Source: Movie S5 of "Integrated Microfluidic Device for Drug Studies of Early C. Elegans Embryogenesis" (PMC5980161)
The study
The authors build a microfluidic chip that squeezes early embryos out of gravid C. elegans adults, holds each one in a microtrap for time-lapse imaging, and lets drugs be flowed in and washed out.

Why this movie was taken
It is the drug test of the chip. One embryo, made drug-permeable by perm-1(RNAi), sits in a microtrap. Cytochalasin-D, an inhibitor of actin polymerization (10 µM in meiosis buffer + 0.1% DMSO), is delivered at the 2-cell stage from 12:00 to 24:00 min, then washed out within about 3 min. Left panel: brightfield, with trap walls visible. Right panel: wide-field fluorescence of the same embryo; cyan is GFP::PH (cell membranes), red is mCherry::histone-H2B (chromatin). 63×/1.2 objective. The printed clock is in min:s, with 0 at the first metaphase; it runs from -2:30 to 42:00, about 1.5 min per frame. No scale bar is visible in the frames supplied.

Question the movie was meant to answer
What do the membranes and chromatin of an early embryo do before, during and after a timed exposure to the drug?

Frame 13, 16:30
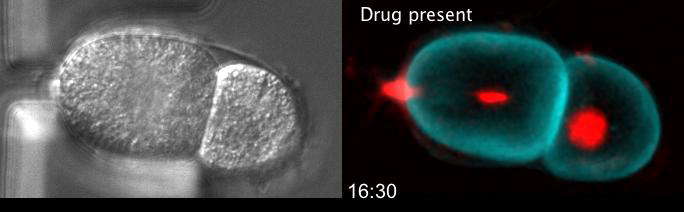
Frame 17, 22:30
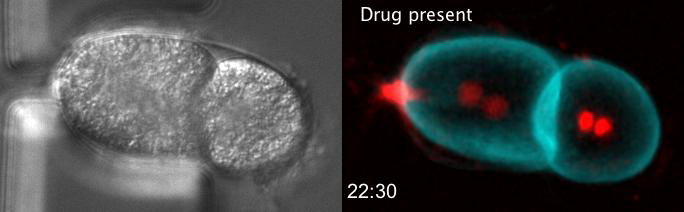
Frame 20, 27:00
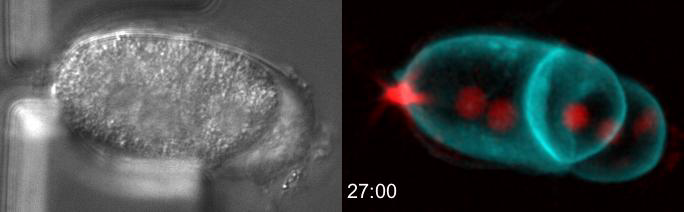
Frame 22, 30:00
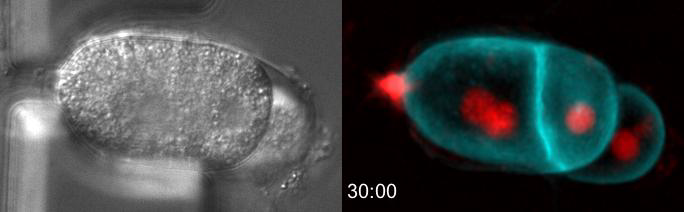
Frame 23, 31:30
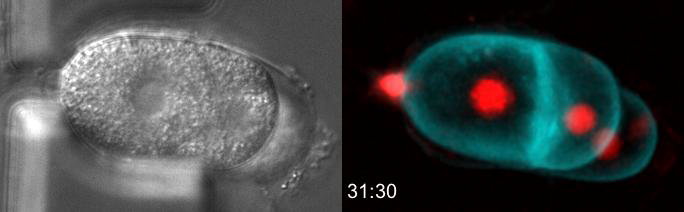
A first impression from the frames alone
P1 gains a membrane boundary after its nuclei have re-formed, within one 1.5 min step and before washout is nominally complete. Frames: P1's chromosome sets are apart at 22:30. By 25:30 they are rounded, touching nuclei with no GFP::PH between them. At 27:00 a closed inner contour and a posterior lobe are present, and they persist with one nucleus each. The background says washout takes about 3 min from 24:00, so the boundary appears while drug could still be leaving. AB, about 9 min past its anaphase, gains none. Knowledge: cytokinesis normally follows anaphase within a few minutes, in a limited window of mitotic exit. Inference: P1 may keep a primed RhoA zone that waits for actin and fires as the drug falls below a threshold, giving a furrow uncoupled from anaphase. Alternatives are slow ingression in depth during exposure, or flow-driven displacement.

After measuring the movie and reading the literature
Posterior cell divides late after drug washout
When an actin-blocking drug was washed away from one two-cell worm embryo, the cell that had just separated its chromosomes still split, a few minutes late, while its neighbour, further past that stage, waited for its next division; the authors report exactly this.

What cannot be tested comes first. The fluorescence panels are maximum projections with no actin, myosin, RhoA or drug signal, and the only drug movie shows one embryo. Why P1 divided and AB did not therefore stays open.

The event itself is real: 1 of 1 P1 cells gained a boundary and 0 of 1 AB cells did. P1 is a single contour through 24:00; from 27:00 it is two lasting cells. Membrane signal around its nuclei is 12-21 for fourteen frames, then 53 and 85. The same measure rises in 4 of 4 other divisions I tried, in this embryo and the control, so AB's flat 13-20 through 34:30 is a meaningful negative. The trap does not move.

Some checks went against my first reading. I had thought furrowing could be measured at 25:30. Streaks are visible then, and P1's clear area takes its largest drop, but over a longer baseline the values are not exceptional, and AB's cortex also gains texture. Onset is only placed between 24:00 and 27:00, so the reader's single step stands. At 27:00 a hole remains inside the new contour and is gone at 28:30, at all three thresholds, which looks like a partition closing.

The 'no membrane between touching nuclei' test is weak. P1's chromosome sets stay 14-17 px apart against 26-47 px in the control, and EMS is sharp in DIC while P2 is blurred, so the division axis is probably tilted in depth and could hide an early or shallow furrow.

The delay is modest: 4.5 min from first visible separation to boundary, against 2 min in control P1 and 3 min in this embryo's first division, with 1.5-2 min sampling. The simplest account is that rinsing restored actin while P1 could still furrow, and AB, already about 6 min past separation, could not. Ink clears the chip within about a minute, but at five times the drug run's flow. Timing and cell identity are fully confounded here. In published mutants P1 outperforms AB when spindle signals weaken, but both fail when the formin is lost. A primed RhoA zone is neither shown nor excluded.

The authors already report this. Figure 4b labels 24:00 'P1 cytokinesis blocked' and 27:00 'P1 cytokinesis rescued', and the text contrasts P1's delayed cytokinesis with AB's wait until after its next S phase, citing four embryos in three experiments. Only the hole closing and the delay estimate are added. I score it low.

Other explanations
(1) Slow or shallow ingression in depth during exposure. For: tilted axis and projections would hide it; a normal furrow can be hidden edge-on. Against: ring median 12-17 at 19:30-25:30, and membrane-free area at 22:30-24:00 (4001, 4194 px) is not reduced. These would not detect a shallow furrow. About 15%.
(2) Displaced or tilted existing membrane, flow-driven. For: shape and focus change between 25:30 and 27:00 in DIC, just as flow is switched. Against: trap wall <=0.5 px shift, hole closes, two lasting cells. About 3% as sole cause; added rotation is likely.
(3) Cell identity: P1 tolerates weak cytokinesis better. For: P1 completes more often than AB in centralspindlin and most chromosomal passenger mutants. Against: both 2-cell blastomeres fail in the formin mutant, the nearest to actin loss. About 25-30% as contributor.
(4) Primed RhoA zone. Not excluded, not tested; a delay this short does not require uncoupling from anaphase. It could also be a molecular version of the best explanation.

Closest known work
Nearest: PMC5980161 (opened, source). Same embryo, frames and P1/AB contrast. Left as new: only the hole at 27:00 closing by 28:30, and a like-for-like delay estimate.
PMC3173474 (opened by passages): perm-1(RNAi) embryos, membrane and histone markers; latrunculin A after anaphase onset blocks one-cell furrowing but not nuclear division. Passages read show no washout rescue or AB/P1 comparison.
PMC6054530 (opened by passages): at the four-cell stage EMS and P2 resist latrunculin A and formin loss, ABa/ABp fail. Later stage, continuous exposure.
PMC11536048 (opened by passages): P1 completes more often than AB in centralspindlin and most CPC mutants; both fail in the formin mutant. Genetic, no washout.
PMC6784142 (opened, keywords only): review; no competence-window passage found.
A limited post-anaphase window is recalled general knowledge, not tested by a paper I opened.

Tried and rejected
My own claim that furrowing is measurably under way by 25:30: withdrawn, because a longer baseline (frames 6-18) contains equal or more extreme values. Drift, splice, repeated frames: rejected. Outline notch: none at 25:30, solidity 0.9888 within 0.9887-0.9913; it falls to 0.984 and 0.977 once the lobe is visible. Hidden AB boundary: ring 13-20 through 34:30, although its upper-ring value reaches 52 at 30:00 against 31-44 mostly, when the nuclei and AB/EMS interface are moving. Unresolved: a faint red streak in P2 from 27:00 (95th percentile 13 -> 89); debris, polar body or chromatin tail, so P2's 'one nucleus' is not fully clean.

